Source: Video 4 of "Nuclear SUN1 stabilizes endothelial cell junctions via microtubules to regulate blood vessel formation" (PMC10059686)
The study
The authors deplete SUN1, a LINC complex protein of the nuclear membrane, in mouse, zebrafish and cultured human endothelial cells, and ask what it does in blood vessel formation and cell-cell junctions.

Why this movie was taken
To follow vessel sprouting live in an embryo. It shows a Tg(fli:LifeAct-GFP) zebrafish embryo injected at the one-cell stage with a morpholino against sun1b; a separate movie shows a non-targeting morpholino control. Green is LifeAct-GFP, which labels the actin cytoskeleton of endothelial cells. The vessels of interest are the inter-segmental vessels (ISVs), which normally sprout from the dorsal aorta and connect to the dorsal longitudinal anastomotic vessel (DLAV). Single panel; A, anterior (left); P, posterior (right). The white arrowhead marks one ISV picked out by the authors. Confocal imaging of an anaesthetised embryo in agarose at 28.5°C, one image every 15 min, from 26 to 36 hours post fertilization (printed clock, hpf); the file may repeat frames. Scale bar 20 µm.

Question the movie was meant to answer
How do the ISVs behave over this period in an embryo given the sun1b morpholino?

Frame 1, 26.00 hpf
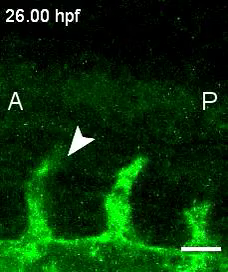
Endothelial cells of the dorsal aorta are building the trunk's inter-segmental vessels, and LifeAct-GFP reports their actin. In normal zebrafish, VEGF-A draws tip cells out of the aorta while Notch signalling holds neighbours back as stalk cells. The sprouts climb along somite boundaries, then their tips meet adjacent tips dorsally and form the DLAV. This requires tip protrusions that extend and retract, and junctions that loosen enough for cells to rearrange yet keep the sprout joined. SUN1 spans the inner nuclear membrane and, with nesprins, couples the nucleus to the cytoskeleton; the experiment asks whether reducing sun1b disturbs this outgrowth and connection.

At 26 hpf sprouting has begun despite the morpholino. Three sprouts remain rooted in the actin-rich aortic wall: the two anterior ones reach roughly 40–45 µm and the posterior one about 20 µm, fitting the known anterior-to-posterior order of trunk development. In the study's control embryo both visible ISVs already stand about 65–70 µm tall at this clock time, and wild-type lead cells in another study averaged about 55 µm (PMC8412281), so this embryo starts behind, through slower growth, later sprouting or a more posterior field. The longer sprouts tilt posteriorly from the aorta, presumably along somite boundaries, which are unlabelled. The marked sprout tapers into a faint tip, probably a thin protrusion or one partly out of focus, while the youngest ends in a short fork, suggesting exploratory protrusions. No DLAV is visible dorsally, so no connection has formed.

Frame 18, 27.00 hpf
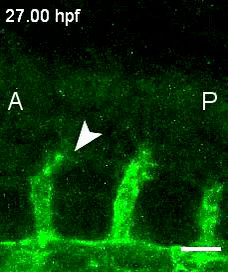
The tip cells spend this hour probing more than advancing, and at 26.50 hpf the middle sprout's cell briefly rounds up. In that one time point LifeAct-GFP fills the sprout almost uniformly, its outline turns smooth and its tip drops about 5 µm; by 26.75 the patchy actin and the height are back. The neighbours do not brighten, so this is a change in that sprout alone, probably rounding for division or a strong actomyosin contraction. Tip cells elsewhere round up in mitosis and two daughters then share the sprout (PMC4610218), but no daughter cells are resolved here. The middle sprout finishes a few µm longer, with small side protrusions at its posterior edge.

The youngest sprout gains most, roughly 10 µm, after its fork gives way to a narrow tip and then a side arm that is gone within 15 minutes. The marked sprout's actin-bright region moves dorsally, but its faint end hardly advances. Such turnover probably reflects actin polymerisation pushing protrusions out while failed adhesion or contraction withdraws them, and control tip cells in this study also reshape their prongs between time points. All three sprouts stay rooted in the aorta, and none has contacted a neighbour.

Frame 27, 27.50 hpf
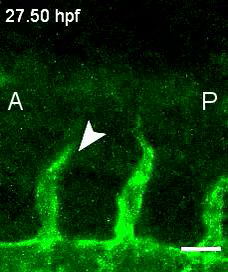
The middle sprout now switches from probing to a fast reach. Its front splits into two short prongs at 27.25 hpf with almost no gain in height; by 27.50 a single thin process extends about 15 µm further dorsally. The tip cell probably consolidated its actin polymerisation and adhesion into one leading protrusion, though this cannot show whether the cell body has followed. That process bends anteriorly, away from the sprout's posterior tilt, so it may be sampling a new path rather than simply tracking the somite boundary.

Below it, LifeAct-GFP outlines a dimmer core in the stalk, which could be the actin-poor interior of a cell, two cells lying side by side or, less certainly, an early lumen.

The marked sprout advances only about 5 µm as its separate actin spots become a continuous, tapered tip. The youngest now reaches the edge of view, so its length is a minimum. Sun1b morphants can therefore still extend rapidly, but neighbouring sprouts differ and none has connected.

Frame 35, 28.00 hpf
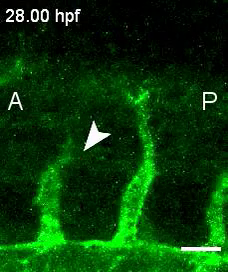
The middle sprout's tip cell has turned its fast reach into real outgrowth: it climbs about 12 µm in half an hour, fairly steadily, and its thin process thickens into a broader column. This suggests cell body and cortical actin have followed the protrusion, though the nucleus is unlabelled. At 28.00 hpf its tip splits into short anterior and posterior arms. In normal ISVs, such branching at the dorsal level begins the search for DLAV partners, but these could still retract.

From the anterior edge, another actin-rich process now extends posteriorly at a similar dorsal level, probably from the next ISV forward. It has not met the middle sprout.

The marked sprout instead rounds up. At 27.75 actin fills it from base to front, its outline becomes smooth and bullet-shaped, and the bright front drops about 10 µm with only a faint trace beyond. By 28.00 the patchy texture and a weak, narrow tip return, with strong actin left near the base. The middle sprout went through the same change at 26.50 and began its climb within the hour, so this could be a division, which lead cells typically undergo at the horizontal myoseptum before one daughter climbs on (PMC8412281). Contraction is the alternative, and no daughters are resolved. The marked sprout's lag behind its neighbour is widening.

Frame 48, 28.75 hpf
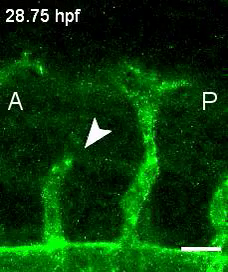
The middle sprout's tip cell has shifted from climbing to searching sideways for DLAV partners. Its short arms grow into a clear fork by 28.50 hpf, then the posterior arm levels out into an actin-rich process about 15 µm long while the anterior side becomes a diffuse, branched front. The neck below roughly doubles in width as the stalk near the aorta narrows, consistent with endothelial cell material moving dorsally, though cell boundaries are unlabelled. A persistent bright actin focus low in the stalk could be a cell-cell junction or local contraction.

The process from the next ISV forward also gains about 10 µm posteriorly and curves over, but a wide gap still separates it from the middle sprout.

The marked sprout makes no net progress. Its front strengthens at 28.25, then weakens into two actin spots with a faint trace beyond, probably repeated failure to stabilise a leading protrusion. A sprout stalling beside a branching neighbour argues against a uniform block on outgrowth in this morphant.

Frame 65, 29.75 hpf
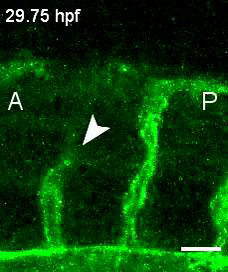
The middle sprout's tip region now favours one side: its posterior arm becomes the main route while its anterior arm loses its visible link. The posterior process lengthens in steps, with short side protrusions at 29.25 hpf, and gains at least 20 µm before leaving view, so any contact with the next ISV cannot be seen. The anterior arm narrows to a prong, then fades to an isolated actin spot by 29.75, through retraction, actin loss or a focus shift. The posterior arm has broadened, so cell material has probably followed it.

In the stalk below, the earlier bright focus gives way to paired actin-rich lines around a dimmer core, fitting neighbouring cell borders or an early lumen; LifeAct alone cannot decide.

The marked sprout develops similar bright edges and a slightly swollen mid-stalk, yet its front stays put, with only a faint, fluctuating trace beyond. Its cells are thus still remodelling actin without producing net advance. The process from the next anterior ISV thickens but gains little, leaving the gap open.

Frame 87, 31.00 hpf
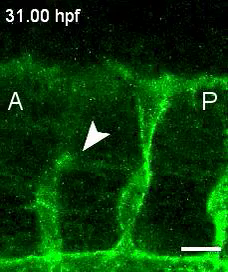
The youngest sprout's cell rounds up at 30.00 hpf, while the middle sprout's cells redistribute along their vessel instead of climbing. The youngest sprout's bulge, just below mid-trunk level, fills uniformly with bright actin at 30.00 and is patchy again by 30.50. All three sprouts have now shown one such episode at about 35–40 µm above the aorta. That fits division near the horizontal myoseptum, though contraction remains possible and the bulge is cut by the edge of view.

The middle sprout's upper stalk also brightens and compacts at 30.00, then opens into a V of two actin-rich strands; the mid-stalk pinches to roughly half its earlier width, and the lower stalk re-widens around a dimmer core. From 30.25 a bright actin node marks the pinch, possibly a cell-cell junction under tension or local contraction. The strands could be separating cells, perhaps daughters, or the edges of one spread cell; an early lumen remains possible below. Dorsally, the isolated anterior spot becomes a short oblique process that nearly reaches the middle sprout's head by 31.00, while only faint, diffuse signal spans the gap toward the next anterior ISV, so anterior joining is not established.

The marked sprout's faint front extends around 30.00–30.25, then withdraws to a short actin-bright cap. Shifting actin in its stalk shows continued remodelling without sustained advance.

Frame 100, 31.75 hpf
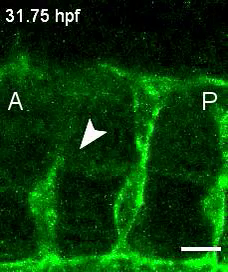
The middle sprout's endothelial cells reorganise their stalk as the youngest sprout makes its long climb. The youngest sprout's upper stalk appears at the edge of view from 31.25 hpf and by 31.75 stands about 75 µm above the aorta, close to DLAV level. It has clearly overtaken the marked sprout, less than two hours after its rounding episode, although part of the climb may have happened outside view.

The middle sprout's actin node at the pinch spreads by 31.50 into a cable along the stalk's posterior side, and the lower stalk's dark core becomes more sharply outlined. The cable could be a lengthening cell-cell junction as cells slide past one another, or contractile cortical actin. The core could be a lumen, but also a gap between two strands or a cell's actin-poor interior. At its head, the short anterior process appears to join by 31.75, although it still ends short of the next ISV forward, whose cells extend a faint dorsal filament at 31.25 that does not persist.

The marked sprout gathers actin in a swollen mid-stalk while its thin tip stays near 50 µm, suggesting a tip-advance defect rather than inactive cells. The aortic wall has moved about 5 µm ventrally since 29.75, so heights measured from it now include some growth or shift of the trunk.

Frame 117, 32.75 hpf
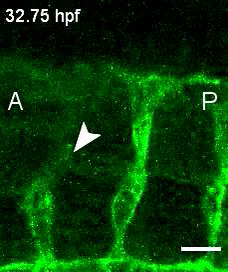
The marked sprout's tip cell makes another attempt to advance, but only a thin process takes part. By 32.00 hpf it bends posteriorly and dorsally, and by 32.50 its end has gained roughly 5 µm; by 32.75 it is fainter, with a small actin spot at its tip. The actin-rich stalk meanwhile loses its taper, and its blunt front sits about 10 µm lower. The cell is probably sending out a weak protrusion while its body fails to follow, or even settles back, although a focus change could contribute.

The middle sprout's endothelial cells close the upper V into a thicker, bright-edged column, consistent with strands coming together or one cell reshaping. Below, the dark core blurs and then sharpens again, still without proving a lumen.

Its anterior arm stays joined to the head until about 32.50, then fades to diffuse signal, so that link is unstable. Posteriorly, bright actin now ends just inside view, so no continuous link is visible. The youngest sprout's lower stalk also gains bright edges around a dimmer core.

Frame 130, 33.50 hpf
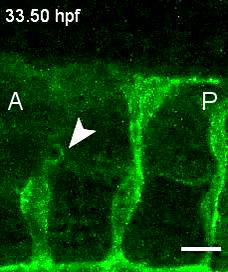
The middle sprout's endothelial cells are strengthening the posterior dorsal route. The gap in actin between its head and posterior arm closes by 33.00 hpf, and the head then spreads into a triangular sheet feeding a thin, straight, actin-rich process. The upper stalk narrows below it, suggesting cells are spreading or being drawn along the future DLAV, perhaps under tension. An anterior spike at 33.00 fades by 33.50, so no anterior link forms. The posterior arm's bright end lies a few µm inside view, above and apart from the youngest sprout's upper stalk, so the two are not visibly joined.

The marked sprout's tip cell keeps remodelling without net advance. Its process bends into a hook, then ends in a loop about 7 µm across at 33.50, perhaps a curling protrusion, ruffle or large vesicle. Its stalk rounds up at 33.00, then gathers actin on its anterior side, so activity is poorly converted into dorsal growth.

A faint line between the middle and youngest sprouts sharpens about 40 µm above the aorta. It separates brighter dorsal from darker ventral tissue, and the control embryo has a comparable line, so it is probably the horizontal myoseptum rather than a filopodium. The marked sprout's actin-rich body lies below this level; only its thin process reaches beyond.

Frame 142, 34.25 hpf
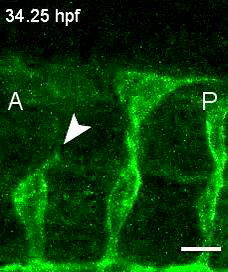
The marked sprout's tip cell is still turning over its protrusion without gaining ground. The loop opens into an oblique process by 33.75 hpf, which shortens to a small hook at 34.00 and ends about 5 µm lower than the loop's top by 34.25. Such quick loss favours a curling protrusion or ruffle over a stable vesicle. Below, the stalk bulges anteriorly to about 20 µm wide and gains actin-rich edges around a dimmer core, so its cells are probably spreading or accumulating behind a tip that cannot pull forward; a local lumen is also possible.

The middle sprout's endothelial cells keep their posterior dorsal process while the triangular head broadens slightly anteriorly, with no anterior link. Its lower stalk again shows sharp edges around a dark core, and the youngest sprout's upper stalk develops a similar pattern. Recurrence in both makes lumen formation more plausible, but neither flow nor a continuous cavity is shown.

The line beside the youngest sprout stays at the same height above the aorta, as a tissue boundary should, so the bulging body of the marked sprout still sits below the probable horizontal myoseptum.

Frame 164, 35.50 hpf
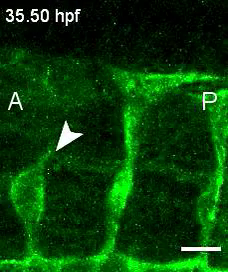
The middle sprout's endothelial cells are widening their posterior dorsal route. Its thin process thickens from 35.25 hpf into an actin-rich band as the triangular head flattens, suggesting cell material is moving along the future DLAV. By 35.50 the youngest sprout's top broadens and sends a short process anteriorly just below that band. The two are now close, but a dark slit separates their visible parts, so joining is still unproven.

The middle stalk's dimmer core persists to 35.25, then fills with bright actin as the swelling compacts by 35.50. This resembles the earlier one-time-point compactions, so a cell rounding up, perhaps to divide, or contracting is likelier than a focus shift. It does not exclude a lumen, because in normal ISVs a lumen shrinks locally while a cell divides and returns afterwards (PMC4610218).

The marked sprout's thin process fades and reappears without meaningful gain. Its stalk near the aorta thins from about 7.5 to 5.5 µm beneath a bulge about 19 µm wide with actin-rich edges, so cells have probably gathered mid-stalk while the connection below stretches or thins. It remains rooted but unconnected dorsally.

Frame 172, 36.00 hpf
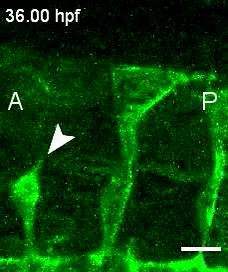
The marked sprout's endothelial cells contract rather than advance at the end of the series. Their elongated, actin-edged bulge still reaches a pointed tip at 35.75 hpf, but by 36.00 it is a compact, actin-filled body whose thin process ends about 5 µm lower. Rounding for division or actomyosin contraction could explain this, as in the earlier episodes. After ten hours the tip stands about 50 µm above the aorta, little beyond its start and with no dorsal connection.

The middle sprout's similar compaction reverses by 35.75, when actin-rich edges reopen around a dimmer core, so it was transient; no division is resolved, and a lumen remains possible. Its head becomes an actin-edged triangle with a strong oblique cable, probably a junction or cortical bundle under tension. The posterior band thins to a beaded strand, so the earlier widening did not last, and joining to the youngest sprout remains unproven. Beside the middle sprout's base a new actin-rich spur rises about 8 µm, possibly a secondary sprout from the vein, which normally appear at about 32–36 hpf (PMC8205915).

Outgrowth in this morphant is therefore uneven, with protrusion and remodelling active but poorly converted into connection. The study's control embryo has both ISVs joined by a continuous DLAV at this age, but one embryo of each kind cannot tie the difference to SUN1's nucleus-cytoskeleton coupling.

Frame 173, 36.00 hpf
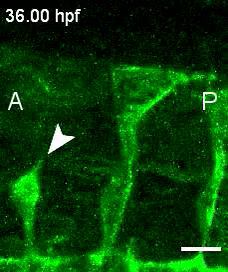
The endothelial cells show no further change, because the clock still reads 36.00 hpf and this is the same time point repeated. The unchanged actin therefore does not mean that the sprouts have become stable or stopped moving.

The series ends with the marked sprout rooted in the aorta but unconnected at about 50 µm, roughly half the height of the middle sprout, whose cells have reached DLAV level at about 95 µm. The marked sprout's compact, actin-filled body is seen at only this one time point. Similar compactions earlier in all three sprouts, including this one at 27.75, relaxed within 15–30 minutes, so this is probably another passing rounding, perhaps a division, or a contraction rather than a final collapse. Whether the marked sprout is permanently stalled or only delayed would need later imaging. In the control embryo both ISVs stood at DLAV level and were joined hours earlier, so the marked sprout is clearly behind, but more embryos are needed to attribute that to sun1b loss.

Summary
Endothelial cells build ISVs by coupling actin-driven tip protrusion to movement of cell bodies and stalk remodelling, then join neighbouring tips into the DLAV. At 26.00 hpf three sprouts were rooted in the aorta. Each then rounded up once, filling with bright actin for a single time point at about 35–40 µm: the middle at 26.50, the marked at 27.75 and the youngest at 30.00. The middle sprout then reached dorsally from about 27.50 and forked at about 76 µm by 28.00; the youngest stood near DLAV level by 31.75; the marked sprout did not climb. The middle sprout's anterior arm came and went until 33.00, and by 34.25 its head was a broad triangle with a thin posterior process. The marked tip repeatedly extended and withdrew while its mid-stalk bulged and its base thinned; at 36.00 the bulge was a compact body. Protrusion and remodelling therefore continued in all three sprouts, but produced lasting outgrowth unequally.

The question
In this sun1b morphant, ISVs sprout and keep protruding, but outgrowth is late and uneven and DLAV formation is incomplete at 36.00 hpf. The marked ISV ends about 50 µm above the aorta, near its starting height and unconnected (compare 26.00, 28.00, 31.75 and 36.00). The middle ISV roughly doubles to about 95 µm, though part of its later gain is the aorta moving ventrally, which also happens in the control. It keeps no anterior link, and its posterior arm ends just inside view without visibly joining the youngest sprout. In the control embryo both ISVs are already about 65–70 µm tall at 26.00, a height the middle morphant sprout reaches only at about 27.75, and a continuous DLAV links them from about 30.50, matching the usual 30–32 hpf (PMC8412281). The contrast fits impaired outgrowth and connection. Because the two embryos differ from the first frame, general delay or a more posterior field could contribute; attribution to sun1b needs more stage-matched embryos and rescue or mutant evidence. The marked sprout may be delayed rather than permanently stalled.

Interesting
First, the rounding episodes occur near the level of a line that is probably the horizontal myoseptum (about 40 µm; clearest 31.75–36.00). In normal ISVs the lead cell typically divides there and one daughter climbs on (PMC8412281). The middle and youngest sprouts climbed after rounding; the marked one did not, so its lead cell may have divided, or tried to, without sending a cell past this level. Confidence is low to moderate because no daughters are resolved, and the control shows similar compactions (30.50, 34.25), so rounding itself is not a morphant trait. Label nuclei and count cells above and below the myoseptum.

Second, material gathers mid-stalk behind the marked sprout's thin tip as the aortic connection narrows (34.25, 36.00). Poor coupling of nuclei to the cytoskeleton could cause this, but a control ISV also bulges near its base before rounding up (30.25–30.50), so a cell preparing to divide is a simpler reading. The shape change is clear, its cause a guess; image nuclear and junction reporters and restore sun1b in endothelium only.

Third, a short actin-rich spur rises beside the middle sprout's base, about 8 µm tall at 36.00 and absent at 34.25. It could be a secondary venous sprout, expected at 32–36 hpf (PMC8205915), or an ectopic one. Confidence is low; use later imaging with arterial and venous reporters.

